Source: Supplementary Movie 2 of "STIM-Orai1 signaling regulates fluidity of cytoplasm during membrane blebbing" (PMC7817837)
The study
The authors film cultured DLD1 human colorectal carcinoma cells that form membrane blebs, which are spherical protrusions of the plasma membrane that detach from the underlying actin filaments, expand and then retract. They ask how the properties of the cytoplasm are regulated during this cycle.

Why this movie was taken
It belongs to a survey of proteins involved in regulating actin filaments, made to compare the protein composition of bleb and non-bleb cytoplasm. The cells express Mena tagged with GFP (green), so green brightness shows where the tagged protein is; there is no separate membrane or actin marker. No drug treatment is stated. Single panel, live confocal fluorescence imaging at 37 °C, one cell per movie. Scale bar 2 µm. The legend says one frame every 2 s, but the printed clock runs from 0000 to 04:01 (apparently min:s) over 74 frames, about 3.3 s per frame, so the exact interval is unsure.

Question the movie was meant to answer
How is GFP-Mena distributed in blebs and in the rest of the cell, and does this distribution change during the bleb cycle?

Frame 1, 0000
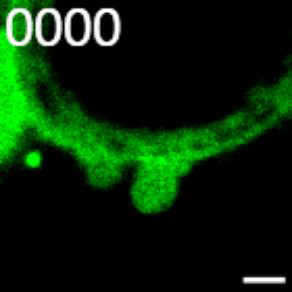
The edge of a DLD1 cell is caught in mid-blebbing, with a thin band of cytoplasm curving around a large Mena-poor region, probably the nucleus, and pushing rounded protrusions into the medium. A bleb forms when plasma membrane separates from the actin cortex, or the cortex ruptures, and myosin-generated pressure drives cytosol into the pocket. In other blebbing cells, actin and its regulators then reassemble under the bare membrane, and myosin pulls it back. Mena, an Ena/VASP protein, binds growing actin barbed ends, promotes elongation and counters capping, so it could help rebuild that cortex. The experiment asks whether GFP-Mena enters blebs freely, is held back or enriched, and whether this changes between expansion and retraction.

Here Mena already fills two blebs: the larger, about 2 µm wide, is nearly as bright as the cytoplasm at its base, while the smaller neighbour is dimmer. Its signal is diffuse and grainy, with no clear rim along either bleb membrane, suggesting a mainly soluble pool. The dimmer bleb may hold less Mena, or may simply be thinner or partly out of focus; without a volume marker these cannot be separated. One frame cannot tell whether either bleb is growing or retracting.

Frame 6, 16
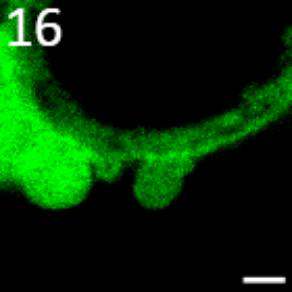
A new bleb inflates beside the two old ones, and Mena fills it from the start. The edge already bulges by about 3 s, is rounded by 9 s, and by 16 s the bleb is roughly 3 µm wide, its tip still advancing about 0.5 µm per frame. Such speed fits pressure-driven cytosol flow into detached membrane better than pushing by actin polymerisation. The bleb is about as bright as the adjoining Mena-rich cytoplasm and has no distinct rim, so Mena probably enters with the cytosol rather than by early recruitment to the membrane. The separate bright spot merges with this region; it may have been an out-of-plane protrusion.

The small neighbour shrinks, suggesting retraction. The original large bleb hardly changes size, yet its Mena signal falls by about a third, to clearly below that at its base. That could mean Mena leaves as the bleb ages. The adjoining cytoplasmic band dims too, but only by about 8–16%, so bleaching or a focus shift may contribute without explaining all of it.

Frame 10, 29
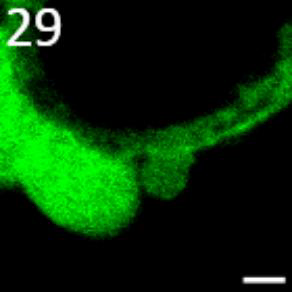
The new bleb is still inflating, and it widens along the cell edge faster than it pushes outward. Its side advances about 2 µm in 13 s and slows as it nears the old bleb, while its tip advances steadily by about 1.3 µm. The membrane is probably peeling from the cortex sideways as pressure pushes cytosol in. The small neighbour stops being a separate protrusion by 23 s; the expanding bleb may have absorbed it or merely overlapped it.

Mena keeps filling the enlarging bleb at nearly the level at its base. It is slightly dimmer distally, perhaps because the bleb thins there, and still forms no clear rim. That favours continued entry with cytosol over capture at the membrane.

The old bleb begins to lose its round outline, as expected if a reassembled cortex pulls on its membrane, but retraction is barely measurable: its tip comes in about 0.4 µm, most of which is drift of the whole cell edge, leaving a shortening of only about 0.15 µm. Mena stays diffuse and dim inside it, so any recruitment to that cortex is too weak to resolve here.

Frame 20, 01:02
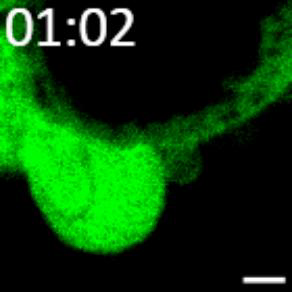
The large bleb stops inflating and reaches a plateau, probably because pressure now balances membrane tension or a new cortex is beginning to resist it. Its tip advances about 0.5 µm by 36 s but barely moves after 46 s, its side slows similarly, and retraction has not begun. Meanwhile Mena brightens, and the distal dimness largely disappears. Mena may be accumulating, or the bleb may have thickened through the optical section; bleaching alone would have dimmed it. No membrane rim is resolved, although a thin Mena-rich line marked the non-blebbing edge at 29 s, before fading.

From about 52 s, a Mena-poor curved seam, fainter at 56–59 s and clear again at 01:02, outlines a rounded compartment near the base. It may be endoplasmic reticulum that has entered the bleb and displaces cytosol: companion movies with ER markers show ER extending into DLD1 blebs and forming rounded, hollow compartments there. An overlapping bleb or a remnant of old cortex would also leave such a line, and no ER, membrane or actin marker separates these here.

The old bleb keeps shrinking slowly and dims further, but overlap and dimming of its adjoining cytoplasm prevent attributing this simply to Mena loss.

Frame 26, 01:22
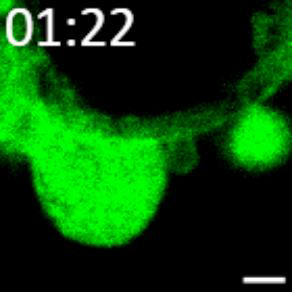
The cell launches another bleb along the thin stretch of edge beyond the old one. Mena appears there as a faint haze by about 01:06, becomes a rounded body by 01:12 and brightens steeply until 01:22, when the bleb is nearly 3 µm wide and joins the edge. Its blurred outline and the earlier gap from the cell suggest that it inflated above or below the optical section and then swelled into it. Its Mena far outshines the neighbouring cytoplasmic band and matches the large bleb. That could mean enrichment, but a thick bleb beside a thin band would look similar.

The large bleb stays near its plateau: its tip shifts inward only about as much as its base, so clear retraction has not begun. Its internal seam bends from frame to frame and weakens, but parts of it still outline the rounded compartment at 01:22. A boundary that reshapes within seconds would suit mobile ER, although a shifting overlap between blebs or a loosening cortex remnant is not excluded. A Mena-rich line marks the thin cell edge again, probably cortex-associated protein. The dim old bleb shows at most a hint of a rim, close to noise.

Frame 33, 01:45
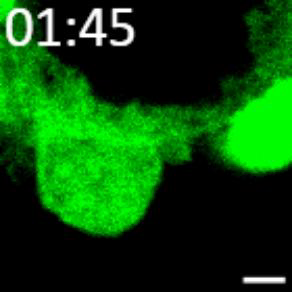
The large bleb now begins to retract: between 01:22 and 01:45 its tip comes in about 0.5 µm while its neck hardly moves, its width shrinks by about as much, and its round outline becomes angular, as expected when a rebuilt cortex pulls unevenly. Mena inside it dims by only about a tenth and by 01:45 also marks faint lines along parts of its sides. These could be the first resolvable cortical Mena. The internal seam still outlines a rounded compartment until about 01:35, then is lost in the dimming interior.

The cytoplasmic band brightens by roughly 40–50% meanwhile, and the shortening old bleb brightens too, so bleaching cannot explain the large bleb's dimming. The Mena-poor region behind the band also recedes about 0.5 µm, so the band thickens. The probable nucleus may be shifting, or the section may be moving through the cell, so Mena loss from the bleb remains unproven.

The newer bleb swells quickly until about 01:39, spreading along the edge, then nearly stops. Its saturated Mena signal now far exceeds the large bleb's, so thickness alone explains it less well. The sharp step to the dim band also leaves its origin uncertain: my earlier note was too firm, since it may be an overlapping protrusion from a thicker region or a brighter neighbouring cell.

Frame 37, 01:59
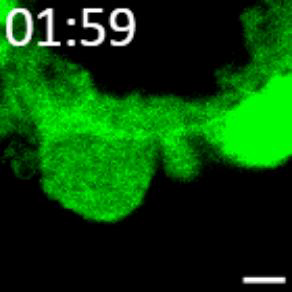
The cell keeps retracting the large bleb while starting a new expansion where the old bleb had shrunk. The large bleb's tip moves in about 0.7 µm, but half of that is a drift of the whole edge, so true shortening is nearer 0.4 µm. Mid-way along it narrows by about 0.8 µm, so its sides draw in more than its tip, supporting slow pulling by a contractile cortex. Mena falls by about a quarter inside, opening a clear step from the neck. The faint side lines do not strengthen, so cortical recruitment there remains unproven.

The old bleb stays a stub until 01:52, then a rounded bleb about 1.5 µm wide pushes out roughly 1 µm by 01:59, probably because the site's cortex detached or tore again. Mena fills it diffusely, near the level of the adjoining cytoplasm. At its base, a Mena-rich line continuing from the large bleb's neck may be cortex left behind.

On the large bleb's other side, a faint small bleb or vesicle sharpens into a ring with a Mena-poor interior: the clearest rim so far, suggesting membrane-associated or cortical Mena.

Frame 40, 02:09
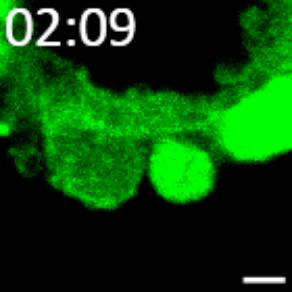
The cell rapidly inflates the new bleb while continuing to retract its large neighbour, so Mena can be compared in opposite phases. The new bleb nearly doubles in width to 3 µm, its tip advancing about 0.5 µm per frame until 02:05 before slowing. Mena starts near the level of the adjoining cytoplasm but becomes far brighter throughout. Passive cytosol filling no longer explains this well, and thickness is a weak explanation because the wider large bleb is much dimmer. Mena is probably enriched in expanding-bleb cytoplasm, though a focus shift or inflow from a Mena-rich region out of plane remains possible. The earlier saturated bleb may be the same phenomenon, making a brighter neighbouring cell less necessary.

The large bleb narrows by about 0.8 µm and shortens slightly beyond the edge's drift. Its interior dims, while Mena now persists along the distal margin, strengthening the case for recruitment to a reassembling, contractile cortex.

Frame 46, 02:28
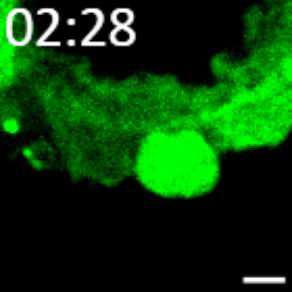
The cell now holds three blebs at successive stages, and their Mena levels fall with age. The youngest widens from about 3 to 4 µm by 02:15, then plateaus with Mena at least 1.8 times that of the adjoining cytoplasm; it is saturated until about 02:25, which hides changes inside, and only just begins to drop out of saturation by 02:28. The sharp step to the cytoplasm at its base persists after filling stops. Soluble protein should equalise across an open neck within seconds, so Mena is probably retained by binding or restricted exchange, unless the neck lies out of plane.

The older saturated protrusion draws in slightly and, from about 02:18, dims to a grainy interior with Mena-rich margins. This bleb-like behaviour further weakens my neighbouring-cell alternative. Bleaching cannot readily explain it, because the unsaturated cytoplasm beside the youngest bleb hardly changes from 02:15.

The large bleb retracts faster, shortening nearly 1 µm beyond the edge's drift while its free side moves in about 1 µm. Its Mena rim is clearest around 02:12–02:15, then breaks up and fades as the margin becomes jagged, suggesting transient cortical recruitment during contraction. The cytoplasm beside it dims too, and the Mena-poor region behind recedes a further 0.8 µm, so a changing section may contribute there.

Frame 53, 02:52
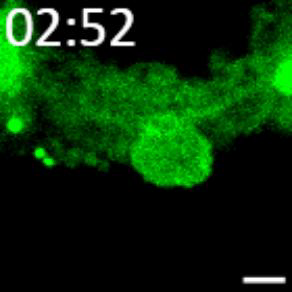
The youngest bleb passes from filling to cortex rebuilding, and its Mena falls well ahead of its size. It stays about 4 µm wide, and its tip moves inward about 0.5 µm, part of it drift of the whole edge, so retraction has barely begun. Yet its saturated interior is already grainy by 02:35 and dims ever faster: from about 1.8 times the adjoining cytoplasm at 02:35 to 1.5 times at 02:45 and near equality at 02:52. That cytoplasm hardly changes, so bleaching is a poor explanation. Mena probably leaves as binding or restricted exchange at the neck relaxes: the sharp basal step softens and signal extends into the neck. Thinning or tilting out of the section could contribute, since the Mena-poor region behind the band keeps receding, by about 2.6 µm in all since 01:22.

A Mena-rich, slightly uneven margin emerges, consistent with Mena at a new cortex, though interior dimming may simply unmask a rim that saturation hid.

The next-older bleb repeats this later phase: its interior dims, Mena lingers distally until about 02:38, then that margin fades as the bleb retracts. The large bleb collapses to a low, beaded remnant. Beyond them, a saturated body grows into view, probably another bleb.

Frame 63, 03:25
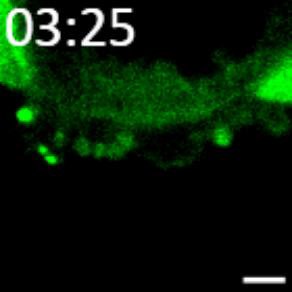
The youngest bleb empties of Mena and retracts slowly. Its rim draws in about 0.8 µm with little edge drift, and it narrows from nearly 4 to about 3 µm, as expected if a rebuilt cortex is contracting. Mena leaves the interior first, outlining a distal rim that is clear from 02:58 to 03:08. The rim is no brighter than the margin at 02:52, so it was probably unmasked rather than newly strengthened. It then thins to faint fragments by 03:25, perhaps as Mena unbinds.

By 02:58 the basal step has already reversed, with the interior at about 0.7 times the adjoining cytoplasm, and it sinks to below 0.2 by 03:25. My earlier idea of relaxed exchange at the neck is therefore insufficient, since equalisation would not overshoot. Mena may be excluded from the ageing bleb, or the bleb may be tilting out of the section. The adjoining cytoplasm also dims, by about 40%, against about 90% in the bleb.

Beside the bleb, a small Mena-rich body rounds up and brightens to about 0.8 µm, possibly a new bleb, while the beaded remnant stays in view. Farther along the edge, the saturated body keeps enlarging until about 03:20.

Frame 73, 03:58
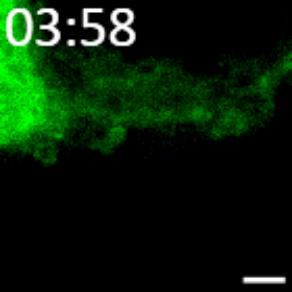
The cell finishes one cycle and begins another: Mena fades from ageing protrusions while a new, broad Mena-rich lobe swells at the opposite end. There, haze bridges the gap between the bright cytoplasm and the isolated spot by 03:41. The lobe engulfs the spot and fills about 2 µm of the gap by 03:45, reaches about 2.6 µm by 03:48, then creeps on for another 0.5 µm by 03:58 while brightening further. This could be another expanding bleb. Several structures do change together at 03:48, including small spots that vanish, so a focus shift may add to the brightening, but most of the lobe's advance came before it.

The saturated protrusion at the other end dims and narrows from about 03:31, before that jump, repeating the fall in Mena with age. The emptied bleb's tip draws in slightly by 03:35, then its last rim fragments disappear by 03:41; its final collapse is not seen, only its loss from view.

The beaded remnant becomes a continuous Mena-rich arc around a Mena-poor hollow, then shortens toward one end. That fits Mena on a contracting cortex, although no actin marker confirms it.

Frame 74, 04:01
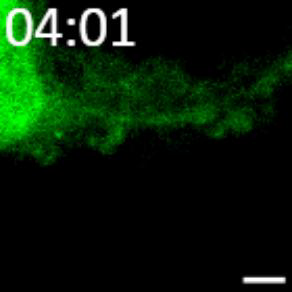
The cell changes little in these last 3 s. The broad Mena-rich lobe stops advancing, and its margin and brightness shift no more than frame-to-frame flicker, so it may have reached a plateau, but the movie ends before showing whether it retracts or loses Mena. The Mena-rich arc still curves around its hollow without further shortening, so contraction there remains unproven. At the opposite end, the ageing protrusion's outer margin fades further, leaving Mena in compact patches near the cell edge.

Across the movie, Mena enters blebs diffusely, reaches high levels in several expanding ones, then falls during plateau and retraction, sometimes lingering at the margin. Probably Mena is enriched early and later lost from bleb cytoplasm, with some bound to the rebuilding cortex. The first large bleb was less enriched, and without a volume or actin marker, thickness and focus remain partial explanations.

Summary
Blebs inflate when plasma membrane separates from the actin cortex and pressurised cytosol flows in. In other blebbing cells, a rebuilt actomyosin cortex then pulls them back. Mena, which promotes actin filament elongation, could help that rebuilding.

This DLD1 cell blebs repeatedly and asynchronously. A large bleb inflates from about 3 s with diffuse Mena, plateaus by 46 s, visibly retracts after 01:22, and is a low, beaded remnant by 02:52. A Mena-poor seam inside it from about 52 s to 01:35 may be endoplasmic reticulum. Along the edge, a Mena-saturated protrusion, probably another bleb, swells from 01:06 to 01:39 and dims from about 02:18. The clearest cycle starts at 01:52: a bleb beginning near cytoplasmic Mena levels saturates as it grows to about 4 µm by 02:15. Its Mena falls from about 02:28–02:35, before its size clearly changes. It then retracts slowly, with a patchy rim lost by 03:41; its final collapse is not seen. A broad Mena-rich lobe swells from about 03:41 and seems to stall by 04:01, its cycle unfinished.

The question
The movie answers partly. Mena is diffuse in expanding blebs and well above the adjoining cytoplasm in several of them. It falls during plateau and retraction, sometimes lingering at the margin. The change with age is clearest in the youngest bleb, relative to adjoining cytoplasm: about equal at 01:59, at least 1.9-fold by 02:15 (saturated), equal again at 02:52, 0.7-fold at 02:58 and below 0.2-fold by 03:25. That cytoplasm stays steady from 02:15 to 02:58, which argues against bleaching. Later work on DLD1 blebs measured GFP-Mena relative to co-expressed RFP and found accumulation in expanding blebs that depends on CaMKII (PMC13083957). Here, true concentration remains uncertain: there is no volume marker, bright blebs saturate, blebs may hold fewer organelles than the cell body, and the Mena-poor, probably nuclear, region recedes about 2.6 µm between 01:22 and 02:52, so the nucleus or the section is shifting. Without an actin marker, the rim is only probably cortical.

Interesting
First, the sharp Mena step at the youngest bleb's base persists after filling stops (02:15–02:28). The bleb may bind Mena or exchange slowly with the cell body; large CaMKII–Mena complexes unable to pass back through the cell body's actin mesh have been proposed (PMC13083957). Confidence is moderate, because the neck may lie out of plane. FRAP or photoactivation across the neck, with inert GFP as control, would separate binding from restricted exchange.

Second, that bleb's Mena falls before clear shrinkage, then drops below the adjoining cytoplasm. Simple equalisation would not overshoot, so the ageing bleb may exclude Mena, perhaps through crowding or lost binding sites. Confidence is moderate for the fall, low for exclusion. Volumetric imaging with an inert volume marker and an actin marker would test this.

Third, a new bleb starts where an old one had shrunk to a stub (01:52–01:59). Newly rebuilt cortex may be weakly attached there. Confidence is low from one event. Mapping many bleb sites with membrane, actin and ezrin markers would show whether sites recur above chance.

